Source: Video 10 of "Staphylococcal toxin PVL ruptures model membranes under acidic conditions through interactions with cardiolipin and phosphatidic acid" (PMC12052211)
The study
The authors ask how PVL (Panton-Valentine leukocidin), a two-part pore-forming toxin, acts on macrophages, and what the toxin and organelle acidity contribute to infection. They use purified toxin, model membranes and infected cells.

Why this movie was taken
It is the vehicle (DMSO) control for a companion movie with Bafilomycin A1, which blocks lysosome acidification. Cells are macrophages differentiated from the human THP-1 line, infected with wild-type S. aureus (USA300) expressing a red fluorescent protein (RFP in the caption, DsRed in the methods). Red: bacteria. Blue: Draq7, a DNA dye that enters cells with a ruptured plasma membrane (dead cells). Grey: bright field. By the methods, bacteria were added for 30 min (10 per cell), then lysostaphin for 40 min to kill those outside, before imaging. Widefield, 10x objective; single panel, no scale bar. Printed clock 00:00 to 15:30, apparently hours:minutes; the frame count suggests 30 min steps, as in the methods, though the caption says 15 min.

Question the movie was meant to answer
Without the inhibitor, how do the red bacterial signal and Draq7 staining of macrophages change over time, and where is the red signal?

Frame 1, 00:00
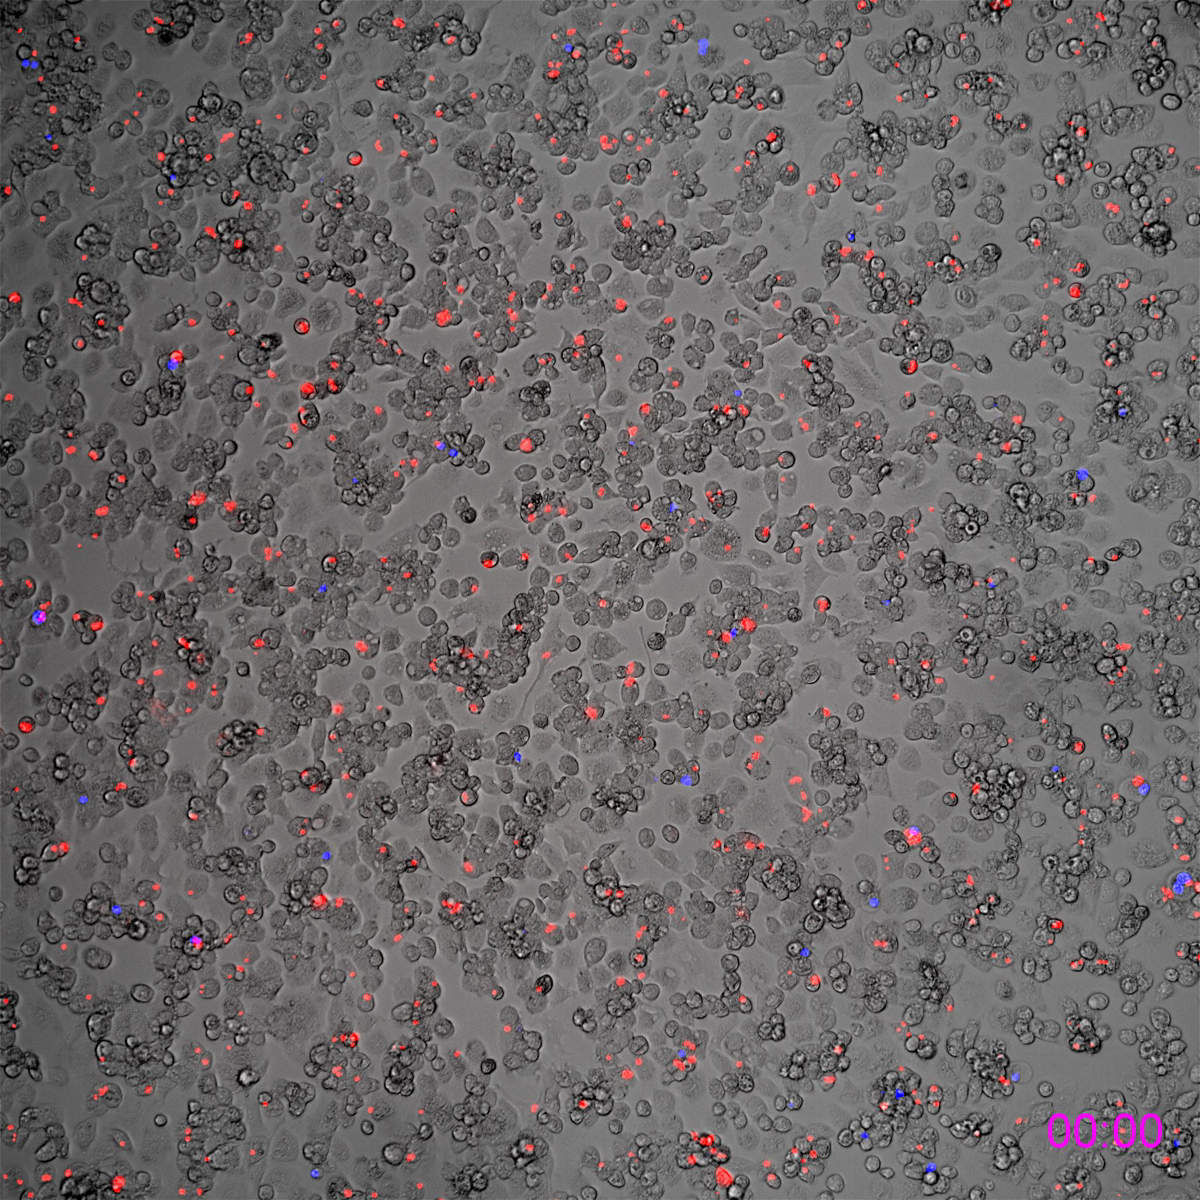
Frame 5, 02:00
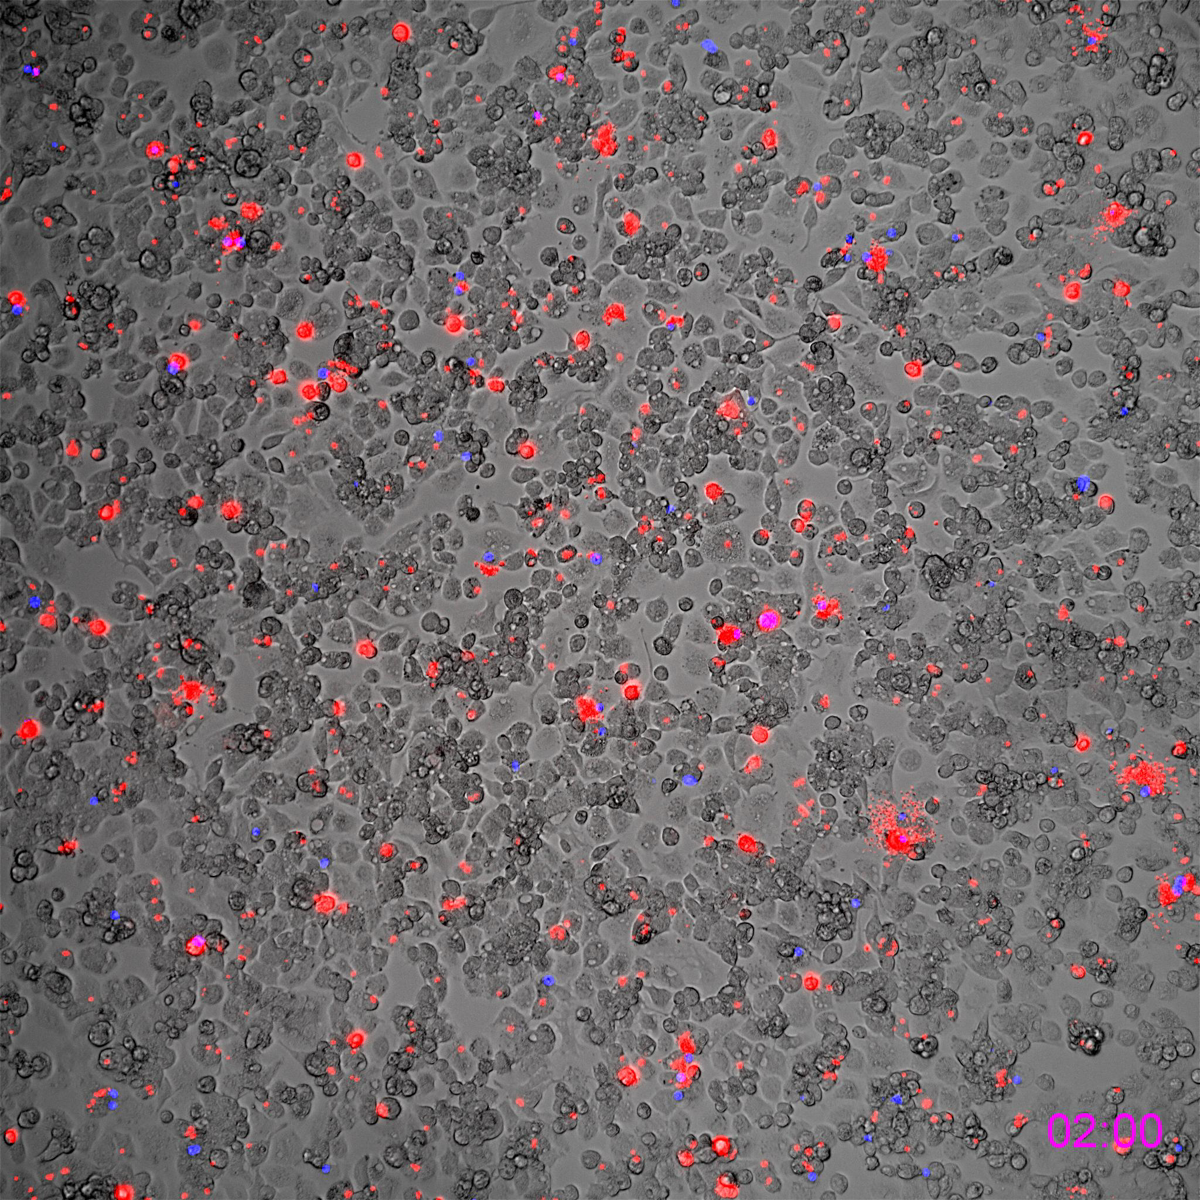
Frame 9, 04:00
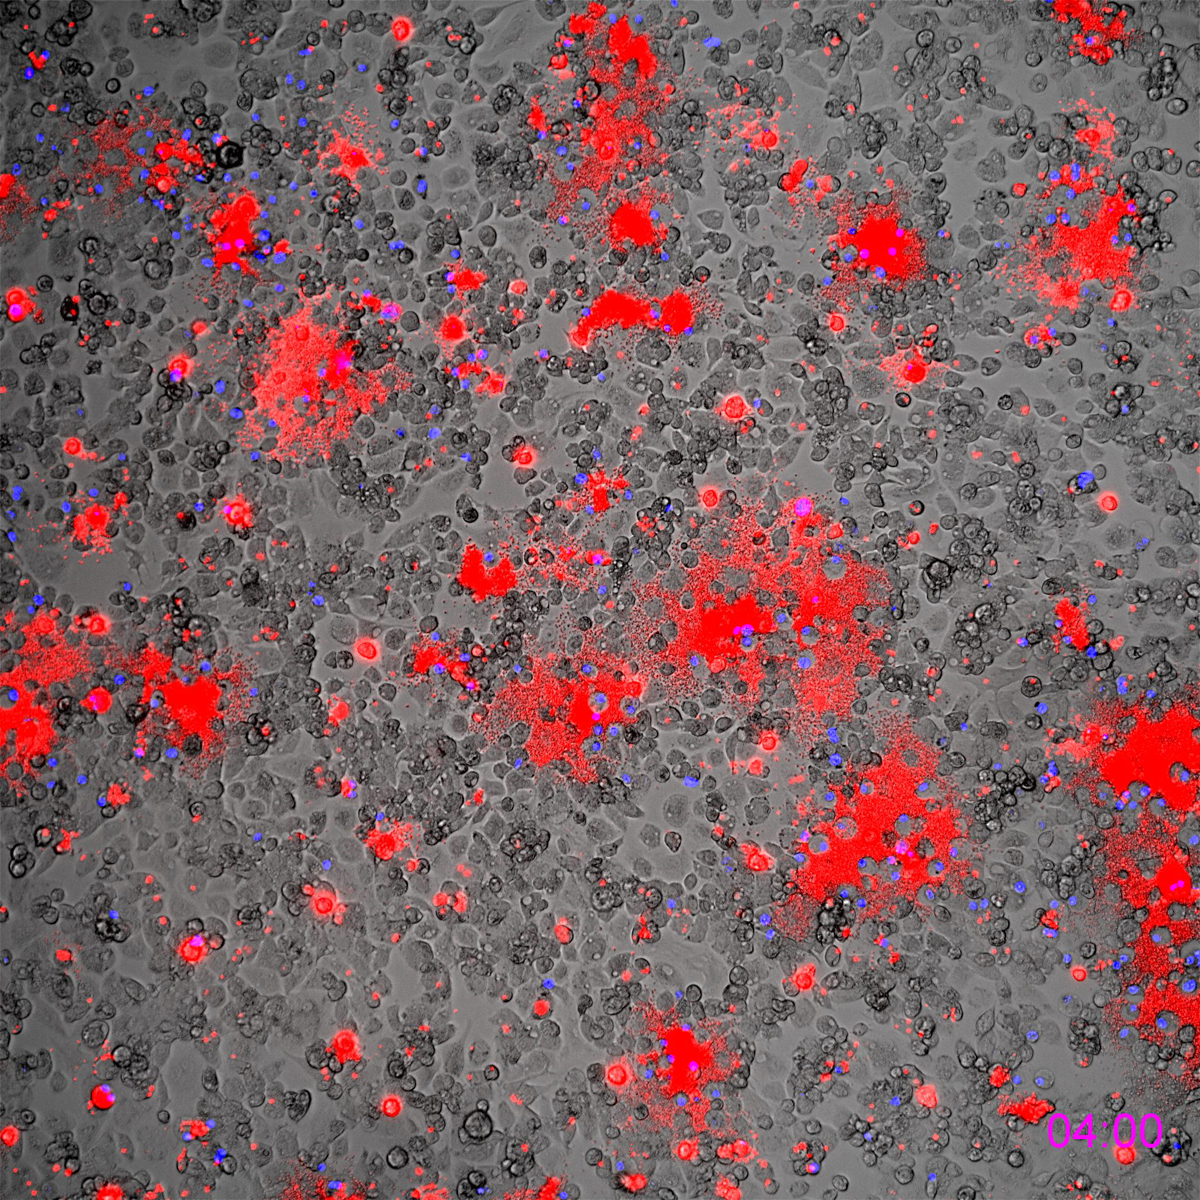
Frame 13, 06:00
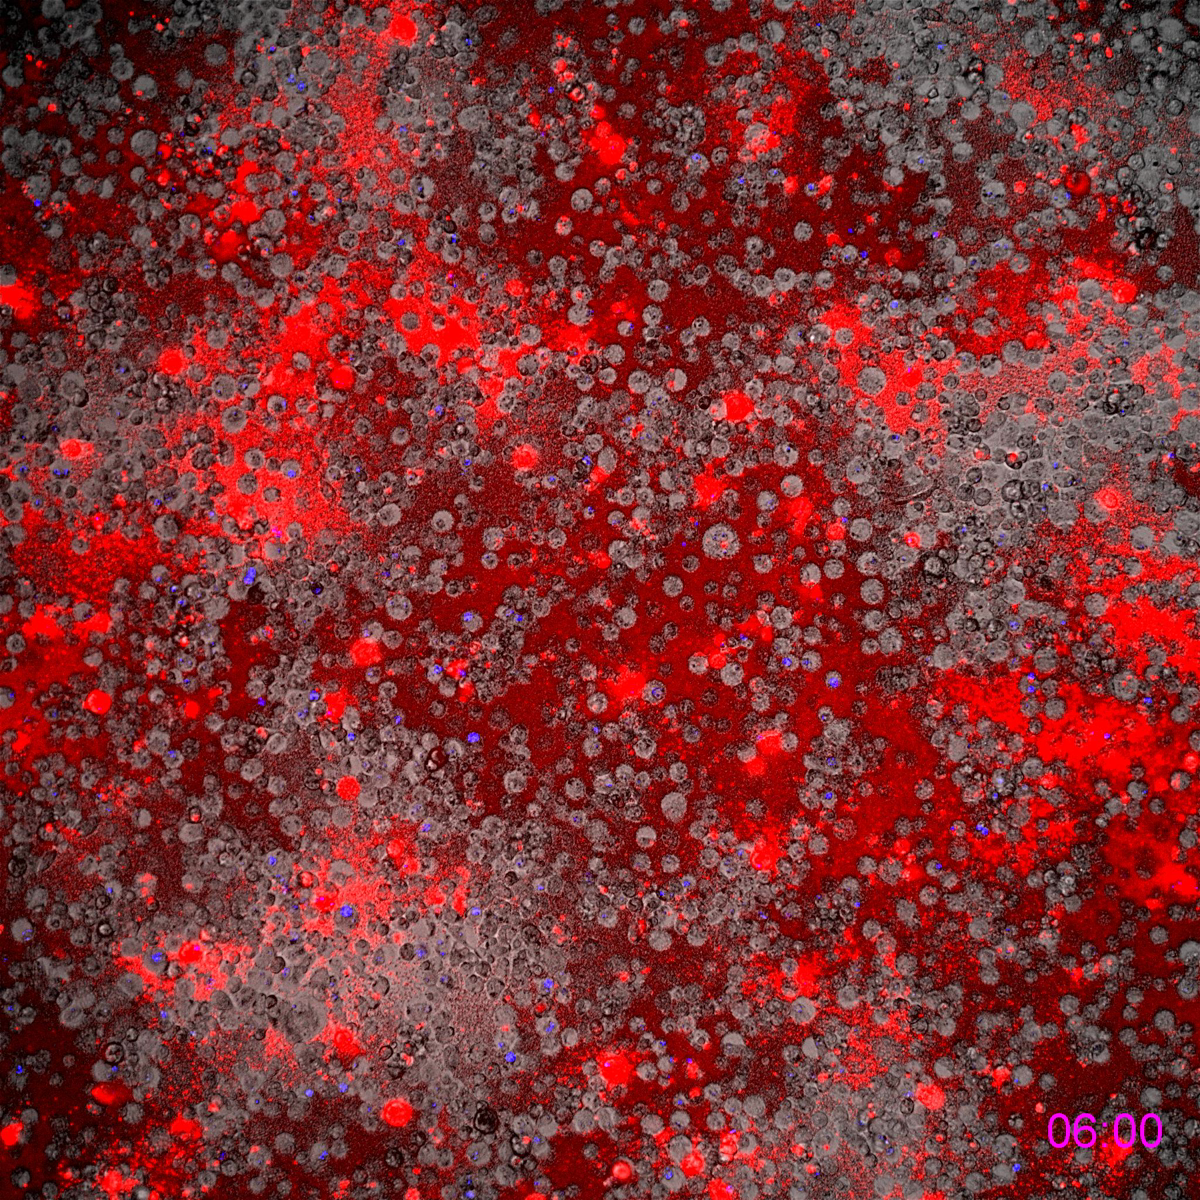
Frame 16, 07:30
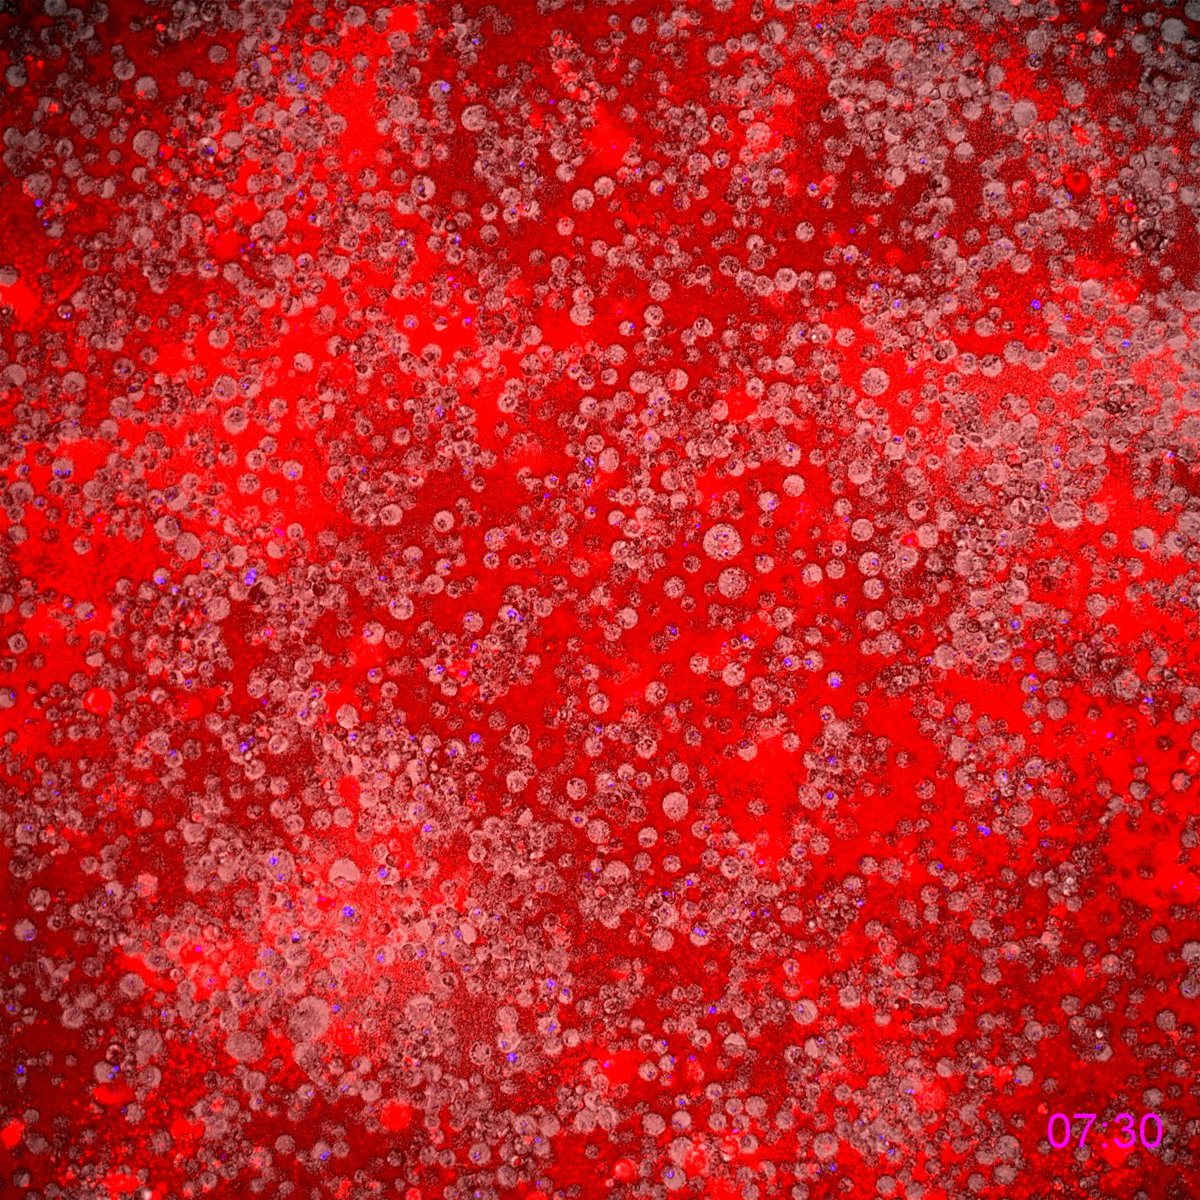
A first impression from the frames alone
Near-synchronous bystander death wave that outruns the bacteria. Seen: Draq7-positive nuclei rise sharply from 03:30-04:00 to 04:30-05:00. Many lie where no RFP is visible nearby, and the colony-edge bias present at 04:00 is gone by 04:30 (earlier counts). Known: staphylococcal leukocidins and other secreted toxins diffuse, and their expression depends on density. Inference: a well-wide toxin concentration may cross a threshold, perhaps after quorum-sensing (agr) induction, so that most macrophages die without direct bacterial contact. If so, phagosomal acidity would matter little in this phase. Dim undetected bacteria, acidified medium or nutrient loss could contribute.

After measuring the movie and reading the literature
Late macrophage death loses its link to colonies
Macrophages first stain as dead mainly beside growing S. aureus colonies, but half an hour later new deaths are spread almost evenly across the gaps; a spread-out late wave also occurs with bacteria lacking the PVL toxin, though whether a secreted factor or unseen bacteria cause it was not tested.

Three tests that the toxin claim needs are missing and cannot be run here: medium transfer, toxin or agr mutants, and proof that late-dying cells are free of bacteria. The one proxy, distance to any red speck, went against it: at 04:30, 225 of 280 new Draq7 nuclei lie within 10 px of red, and only 19 lie beyond a cell width.

What is seen is a change in where macrophages die. New nuclei per 30 min rise 54, 140, 281 from 03:30 to 04:30. At 04:00 their density falls about five-fold from colony edges to 100-200 px; at 04:30 it is nearly flat, though the farthest bins hold 2 and 6 nuclei. Compared with cells that stain later, colony proximity predicts death at 03:30-04:00 (AUC 0.24, 0.32), barely at 04:30 (0.44) and not at 05:00 (0.54), whatever the thresholds. Colonies then cover a third of the field, a faint red haze fills most of it and frame 10 changes focus or contrast. S10 alone cannot separate toxin from dim bacteria.

The early bias and its loss repeat in two of four testable movies, bafilomycin (S9) and wild type (S6), not in delta-pvl (S7) or complemented (S8). S7 is still the best support for a secreted factor: 150 of 190 new nuclei at 07:00 are >100 px from a large colony, at 5% colony cover, and one close-up shows cells swelling into ghosts in clear medium. Yet the mask there sees only large colonies, bacteria inside cells are invisible, and background texture drifts up slightly during the wave. Colony cover at the peak ranges from 3% (S8) to 39% (S9), so no common load threshold is shown.

I therefore hold a diffusible, PVL-independent contribution as most likely (about 55%), with dim bacteria and delayed death of infected cells as serious rivals. A quorum switch is unnecessary: growth with a dose response is as abrupt. The reader's idea that acidity matters little is not supported: bafilomycin delays the rise in Fig 6F-G.

The paper plots the curves and the delta-pvl delay, and its authors tell reviewers that additional toxins may act; I found no spatial analysis. Culture filtrates and LukAB already kill THP-1 monocytes from outside (PMC4466499). What is left is a live case of an expected effect, and a caution that late whole-well Draq7 percentages may mix direct and bystander death.

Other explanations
1. Dim or out-of-focus extracellular bacteria touch the 'bystanders'. For: 225 of 280 new nuclei within 10 px of red; red haze and dark grains spread from colonies; S5 frame 22 shows grains outside the green cell, many without visible green; texture rises during the S6 wave. Against: clear medium in the S7 close-up and cells in clean gaps. About 35% as main cause in S10/S9, 10% in S7.
2. Delayed death of cells that each took up bacteria. For: 10 bacteria per cell were added; many S10 cells hold red dots; it would give spread-out deaths with no colony bias, as in S7 and S8. Against: in S10 cells without visible dots stain, and dotted cells remain unstained (impression only). About 25% overall; not excluded in S6-S8.
3. Acid or exhausted medium. Untested. In S7 only 5% of the field is colony at the peak and cells swell, which favours lysis. About 10% as main cause.
4. Signals from dying host cells. Untested; about 10% as contributor.
5. Artefact. Frame 10 has a focus/contrast change, but median peak Draq7 intensity is stable (170, 175 at frames 9, 10), thresholds do not matter and S9 repeats the pattern. About 3%.
Percentages overlap because contributors can act together. Also unhelpful to local killing: in S5 several LysoTracker-positive neighbours of a bacteria-filled cell stay unstained to the end of the crop, though that crop probably ends before the late phase.

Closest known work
Nearest opened: PMC4466499 (passages). S. aureus culture filtrates kill THP-1 monocytes, LukAB being a major agent; by its title LukAB kills when extracellular, not intracellular. Same: a secreted factor in the medium kills this line without bacteria. Differs: filtrates and bulk assays on undifferentiated monocytes, no map of death around colonies. What is left as new: the measured loss of distance dependence during a live infection (3 movies) and a spread-out late wave in delta-pvl (1 movie), cause untested.
PMC12052211 (source, opened): same movies and death curves; no spatial analysis found.
PMC10053445 (passages): same laboratory; purified PVL or LukAB makes THP-1 macrophages Draq7-positive; no infection imaging in the passages read.
Seen in search only, not opened: PMC7471978 (review on quorum sensing and toxins in bone infection); PMC4778410 (macrophages fail to clear large inocula).
Six searches were made; none returned a paper mapping late death against colony distance, which is weak evidence of absence.

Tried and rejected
Blue pixel counts as a death curve: rejected, nuclei fade after frame 11. Random dark-texture pixels as position null: replaced by nuclei that stain later. Large-colony distance alone overstates bacteria-free area, so the speck mask was added; it weakened the first reader's claim. Strict distances in S9 also go against it: 8 of 107 and 6 of 91 new nuclei >20 px from red at frames 10, 11. The speck mask cannot be used in S6-S8 (TMRM). Background texture is unusable in S10 because of the frame 10 change. Automatic cell total (754) rejected as clearly too low. My first draft said that texture rose only after the S6 peak, that S8 rose sharply, and that similar colony cover set the time; the numbers do not support these and they are withdrawn. All 40 calls are used, so no further test could be run.

